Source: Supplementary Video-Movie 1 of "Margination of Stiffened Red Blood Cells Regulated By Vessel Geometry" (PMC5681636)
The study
The authors inject fluorescently stained red blood cells, either chemically stiffened or normal, into living mice and record where the cells travel across the width of small ear vessels. They also use flow calculations and microfluidic channels of different cross sections.

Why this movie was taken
It is the stiffened-cell recording of the in vivo experiment; a companion movie shows normal stained cells. Red blood cells from CD1 mice (6 weeks old) were stained with fluorescein isothiocyanate (FITC, which marks the injected cells), stiffened with 200 µM diamide for 10 min, and injected into the heart (200 µl at 0.3% v/v in PBS). The mouse's ear lay against a glass slide on an inverted microscope, filmed with a high-speed camera. The mouse's own red blood cells are not stained. Single view, no labels, clock or scale bar in the frames supplied; the venules studied are 50–100 µm in diameter. Frame interval not stated.

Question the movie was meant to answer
Where across the width of a venule do stiffened red blood cells travel as they flow?

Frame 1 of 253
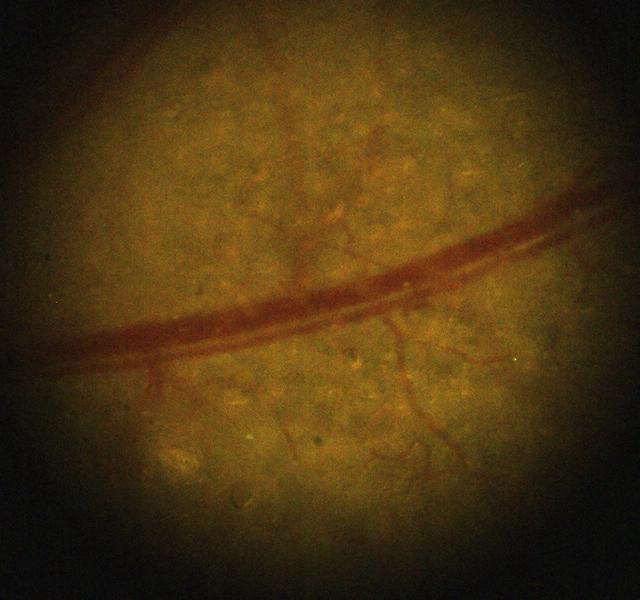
A pair of vessels carries blood through the mouse ear skin, and the haemoglobin of the animal's own unstained red cells makes them dark against the tissue. The wider, darker vessel is probably the venule and the narrow one running beside it probably its companion arteriole, though one frame cannot show flow direction. Finer branches leave the pair to supply or drain the surrounding dermis.

Normal red cells deform in shear, and hydrodynamic lift pushes them away from the wall toward the vessel axis, leaving a thin plasma-rich layer at the edge. Diamide oxidises thiols and cross-links spectrin in the membrane skeleton, so treated cells deform less. They should lift more weakly, and collisions with softer neighbours could push them outward. At the injected dose they are rare, well under one per hundred host cells, so each acts as a tracer within otherwise normal blood.

At this moment the wide vessel is continuously filled with host blood, consistent with a perfused bed. A faint spot lies at its margin, next to the narrow vessel, and a brighter point sits near a fine branch in the tissue. Either could be a FITC-stained cell, but only movement along a vessel would separate a travelling cell from an arrested one or from fixed tissue brightness.

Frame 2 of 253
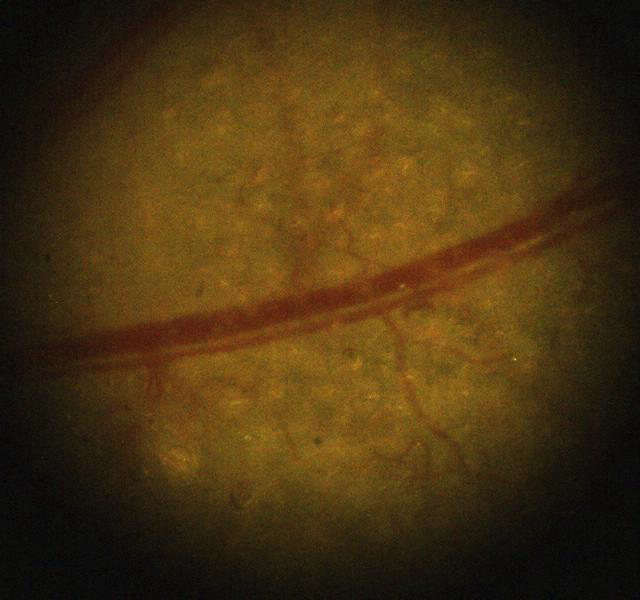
The spot at the margin of the wide vessel is now better supported as a travelling, FITC-stained stiffened cell. It has advanced slightly along the wall, toward the level where the fine branch leaves the narrow vessel, by roughly a fifth of the vessel's width, while nearby tissue features barely shift. It stays at the edge facing the narrow vessel. Flow is slowest near a wall, so a short step fits a cell riding in or beside the plasma-rich layer, where weak lift would leave it. One small step cannot exclude rolling along endothelium or a marked leukocyte-like contaminant, nor give a speed without the frame interval.

The brighter point near the fine branch has not moved, so it is either an arrested cell or fixed tissue brightness. The thin tortuous vessel on the venule's other side changes no more than plain tissue does between two frames, so its red-cell content cannot be said to have changed.

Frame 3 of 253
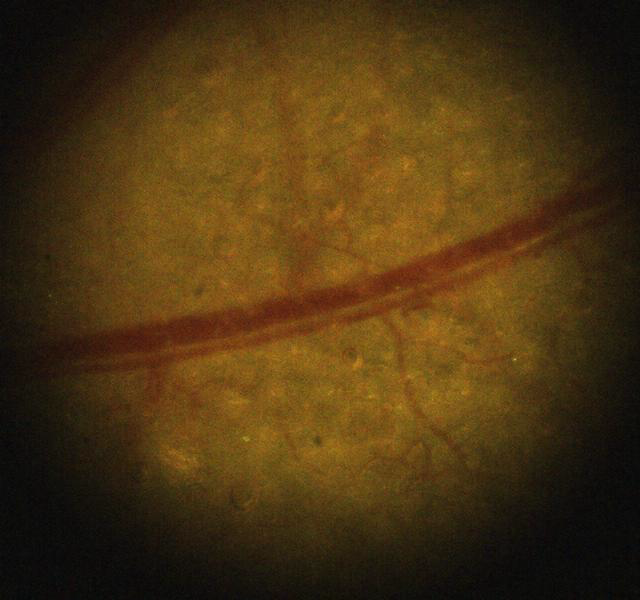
The stained cell is still creeping along the venule's edge. It has taken a second step of about a fifth of the vessel's width in the same direction, hugging the wall that faces the narrow vessel, while the fine branch's origin stays nearly in place. Two similar steps weaken the case for tissue jitter and fit a stiffened cell held in slow near-wall flow, although rolling is not excluded. Its signal is fainter, probably because it tilted, left focus or was partly covered by absorbing host cells.

On the venule's other side, the two thin capillary paths differ in how clearly they show, but by no more than ordinary frame-to-frame scatter in the tissue. This gives no evidence that host red-cell traffic has shifted from one path to the other. The bright point near the fine branch remains fixed.

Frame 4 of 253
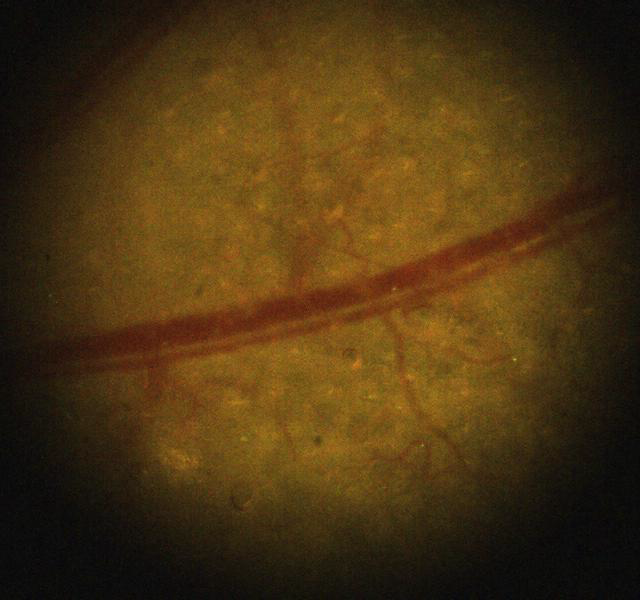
The stained cell at the venule's edge keeps moving in the same direction at the wall facing the narrow vessel. This step, about a seventh of the vessel's width, is a little shorter than the two before, a difference too small to read as slowing from a single interval. The cell looks brighter again, so its earlier dimming was probably tilt, focus or cover by host cells. If this venule is in the studied 50–100 µm range, the step is roughly 7–14 µm, one to two red-cell diameters. Regular steps fit a cell carried in near-wall flow; nothing here shows a pause or a contact with endothelium.

A second marked object is moving in a capillary loop beyond the fine branch. It was faint in the first frames and is now clear, and it has crept along the loop by about a tenth of the venule's width per frame. It is probably another stained cell, passing through a vessel that is narrow enough to test its reduced deformability.

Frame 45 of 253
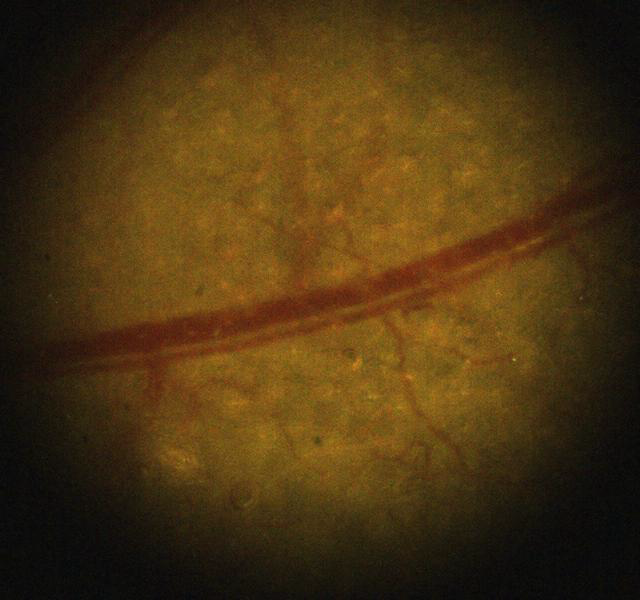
The venule has carried one stiffened cell a long way without drawing it to the axis. The FITC-marked cell seen at the start can be followed through the interval and now lies about eight vessel widths further on, still in the outer third facing the narrow vessel. It averaged a fifth of a vessel width per frame without a pause, which argues against arrest and fits steady near-wall transport with little inward lift.

Dimmer, streaked cells overtake it inside the dark column, covering about half a vessel width per frame (clearest around frames 24–33). Stained cells therefore also travel in the faster inner stream, where overlying haemoglobin probably dims them, and the contrast in speed is what places the bright cell in slow marginal flow.

The narrow vessel carries marked cells the opposite way, at up to about one venule width per frame. Counterflow beside a venule, at greater speed, supports its being the companion arteriole.

The bright point in the tissue is still fixed, yet marked cells emerge from its position along the thin capillary there and move toward the vessel pair. If it is a lodged cell, it is not blocking that path.

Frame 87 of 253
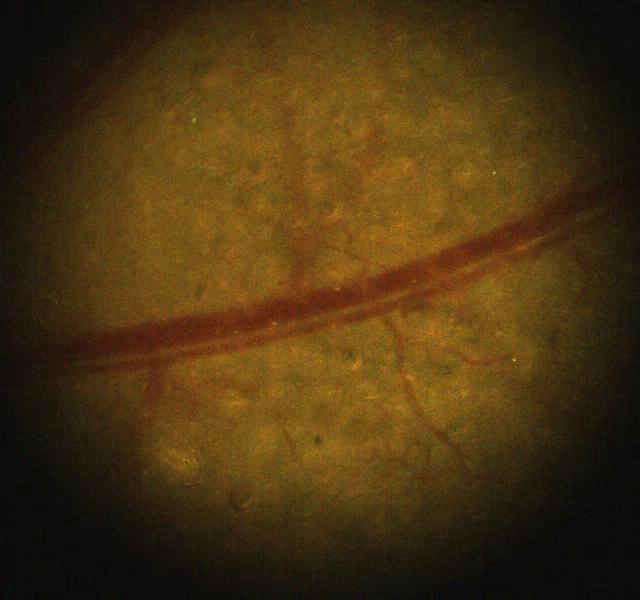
The venule now carries several conspicuous stiffened cells at once, all of them in its slow outer stream. Four FITC-marked spots lie along the vessel: one at the wall away from the narrow vessel, one at the opposite edge, and two on the narrow-vessel side but inside the dark outline. All four advance in the earlier direction by a sixth to a fifth of a vessel width per frame. The cell that looks further inside is no faster than its edge neighbour, so it probably rides against the wall nearest the objective.

Other marked cells, much dimmer, have passed these since the last note at two to three times the speed, some of them projected onto the narrow-vessel side. A fast cell that only looks close to the edge probably lies at another depth, away from the wall. Haemoglobin dims such cells, so the bright ones overstate how exclusively stiffened cells keep to the margin.

Two further marked points have appeared in the dermis beyond the venule, and both creep steadily, probably through capillaries. The point near the fine branch remains fixed, either lodged or not a cell.

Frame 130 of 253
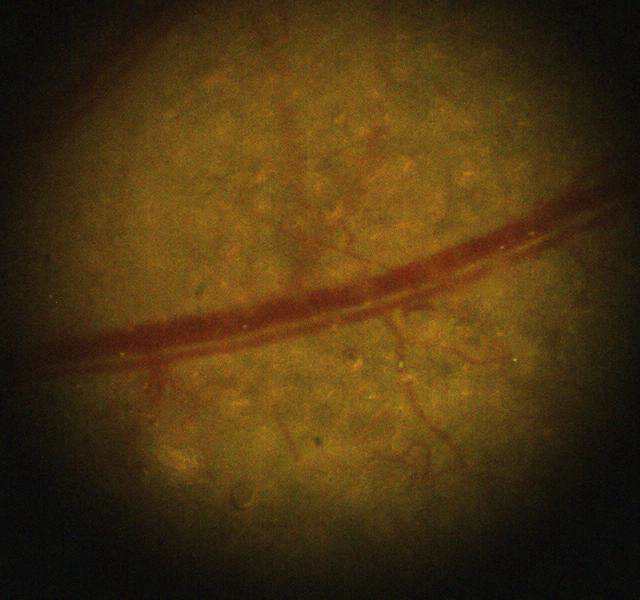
The venule keeps carrying stiffened cells in its slow outer stream long after the first sightings. Six FITC-marked cells now ride inside it, five on the side facing the narrow vessel and one near the opposite wall. The best-followed cell, slightly inside the dark column, advances about a sixth of a vessel width per frame. It has edged inward only slightly over many vessel widths of travel. Weak lift and collisions with softer host cells would explain this. Dimmer cells still pass at more than half a vessel width per frame, so the inner stream is not free of stained cells.

Another marked cell climbs the fine branch toward the vessel pair, at roughly a quarter of the venule's width per frame. This branch therefore drains toward the pair. The narrow vessel flows against the venule and faster than the venule's edge cells, as an arteriole would, so the branch probably crosses it to empty into the venule.

The two points seen earlier in the dermis beyond the venule are gone, while the fixed one near the branch remains.

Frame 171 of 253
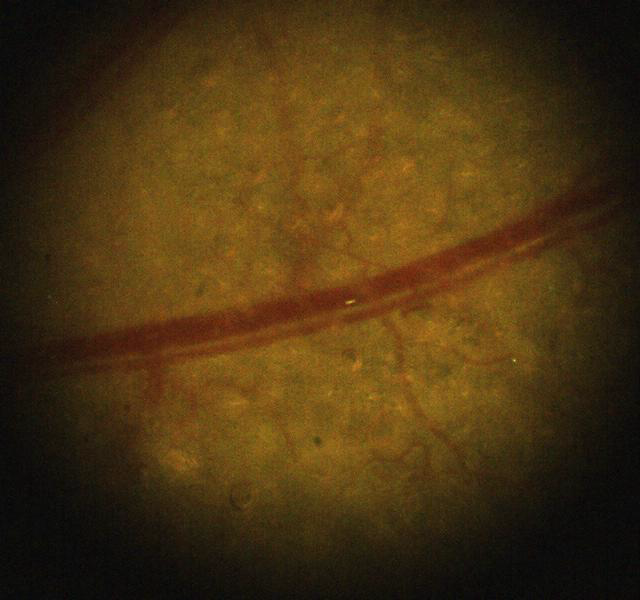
Two stiffened cells have caught up with each other in the slow outer stream and now travel as one elongated bright object. At the last note they ran more than a vessel width apart in the outer third facing the narrow vessel; the trailing one closed the gap and they met at about frames 161–165. The pair then dimmed briefly, probably behind absorbing blood, and brightened again. It advances about a sixth to a fifth of a vessel width per frame without drifting to the axis. Cells confined to nearby slow streamlines can catch up through small speed differences, so contact need not mean that they adhere to each other.

The cell from the fine branch reached the pair and a marked cell then appeared at the venule's edge facing the narrow vessel, moving with the venule and against the narrow vessel. The branch probably crosses the arteriole and feeds the venule's margin on that side.

Most of the other edge cells have moved out of view, although two fainter ones still ride that edge, and dimmer inner cells passed at about two-thirds of a width per frame. This turnover argues against firm adhesion. The fixed tissue point remains.

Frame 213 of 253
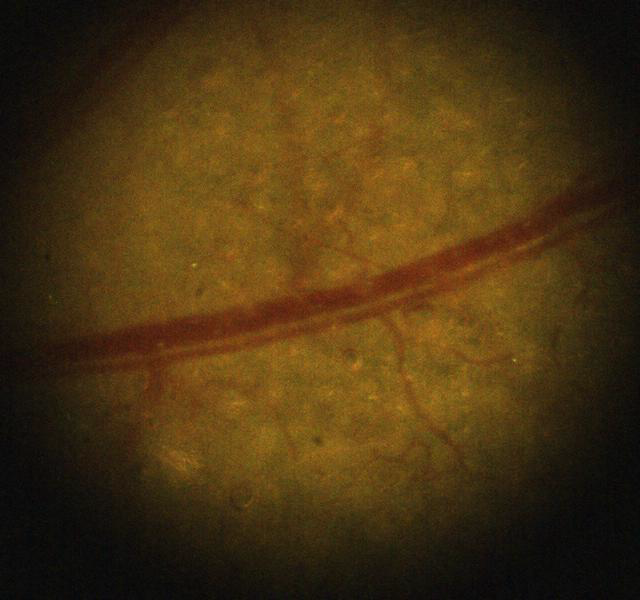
The venule carries stiffened cells at different speeds, and the differences show a velocity gradient across the stream. The bright pair is still present far downstream in the outer third facing the narrow vessel; it briefly resolved into two separate spots at about frames 182–185, which confirms that it is two cells and not one stretched cell. It keeps to about a sixth to a fifth of a vessel width per frame.

One FITC-marked cell crept just inside the wall opposite the narrow vessel at a similar rate. A dimmer one, farther inside, covered about half a vessel width per frame. This faster cell is probably off the near wall and partly screened by host haemoglobin, a reminder that inner cells are undercounted. A third cell advances along the rim facing the narrow vessel.

Marked cells also crossed the narrow vessel quickly in the opposite direction. Beyond the venule, another marked cell moves through the dermis roughly alongside the pair, against the venule's flow and along a path an earlier cell took, probably one capillary, so at least some stiffened cells can traverse the microcirculation. The point near the fine branch stays fixed.

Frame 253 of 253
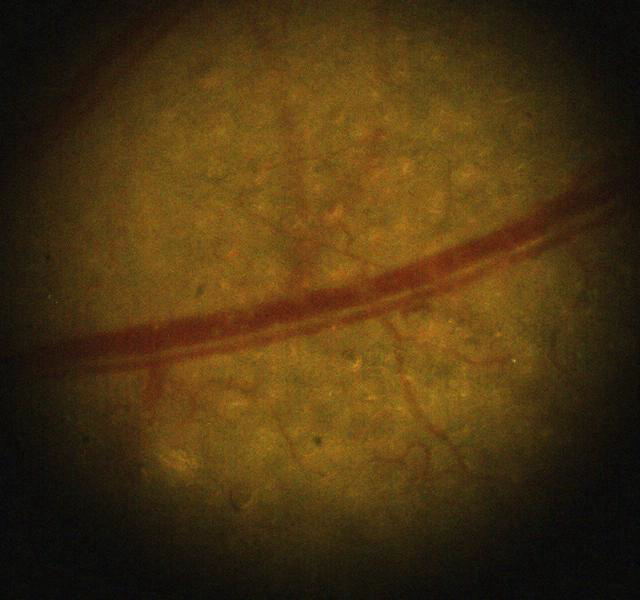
Stiffened cells travel on both sides of the venule and within it at the end of the movie. One FITC-marked cell rides the wall facing the narrow vessel at about a quarter of the venule's width per frame. On the opposite side, two bright cells run about a quarter of the way in from the wall, at roughly a quarter and a third of a width per frame. Dimmer cells farther inside go faster, near half a width per frame. Speed therefore tends to rise from margin to interior, as expected in vessel flow, and the two bright cells show that not all easily seen stiffened cells hug the wall. The bright pair has moved out of view and no marked cells have accumulated, which favours transport over firm adhesion.

The cell in the dermis beyond the venule turned toward the venule before it was lost, so its capillary may drain there. The point near the fine branch has kept its place throughout and could be a lodged cell or fixed brightness.

The bright, slow stiffened cells mostly travelled near the margins, probably through weak lift and collisions with softer cells, while dimmer ones used the inner stream. Attributing the pattern to stiffness requires the normal-cell movie.

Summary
A venule, whose unstained host red cells make it dark, runs beside a narrow vessel in which marked cells travel the opposite way and faster than the venule's edge cells, so that vessel is probably the companion arteriole. Rare FITC-marked, diamide-stiffened cells trace the venule's flow in two classes. Bright ones move about a sixth to a quarter of a vessel width per frame along its margins, mostly the arteriole-facing one, often for many vessel widths with little inward drift; one was followed from frame 1 to 67. Dimmer, streaked ones overtake them at about half a width per frame or more, many inside the dark column. Two edge cells met at about frames 161–165 and went on as a pair. Marked cells also moved through the capillary loop and the fine branch, which drains toward the pair. Nothing accumulated on the wall, which supports transport over firm adhesion. Stiffened cells probably marginate because they lift weakly and softer cells displace them. The frame interval is unknown, so speeds are relative.

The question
The conspicuous stiffened cells travel mainly near the venule's walls: of the slow track segments, roughly seven in ten lay in the arteriole-facing third and two in ten near the opposite wall, with few between. Their low speed relative to inner cells supports a true near-wall position. Some stiffened cells do travel inside, and faster: dim streaks pass throughout (clearest at 24–33), and two bright cells ran about a quarter of the way in after frame 213. Haemoglobin may hide more of them and depth is unresolved, so the movie shows frequent margin travel but not the full distribution. In the companion normal-cell movie, slow tracks were a much smaller share (about a fifth of segments, against three-fifths here) and most cells ran faster. That fits an effect of stiffness, but vessel, flow and frame rate may differ, so it is not proof. Other work agrees: theory predicts that a dilute stiff population concentrates at walls [PMC10686556], and simulated half-stiff blood put stiff cells at the wall and also more of them toward the centre [PMC7093031].

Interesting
First, margin cells favoured the arteriole-facing side, although some used the opposite one. Around frames 138–146 a cell from the fine branch apparently crossed the arteriole and entered the venule at that edge, so side branches may load one margin. Most edge cells, however, were already there upstream, and that edge could also be optically clearer. I am fairly sure of the bias and unsure of its cause. Counts above and below such junctions would test it.

Second, stiffened cells moved through fine vessels repeatedly, and two left along the capillary at the fixed bright point, which never moved. If that point is a lodged cell, it does not block flow. I am fairly sure of the movement and unsure that the point is a cell. Imaging before injection would test this.

Third, the elongated object at 171 was two cells that had caught up with each other; they showed as separate spots at 182–185. Slow marginal streams may bunch stiffened cells. I am confident of the meeting, not of any adhesion between them. Tracking pairs farther downstream would test it.

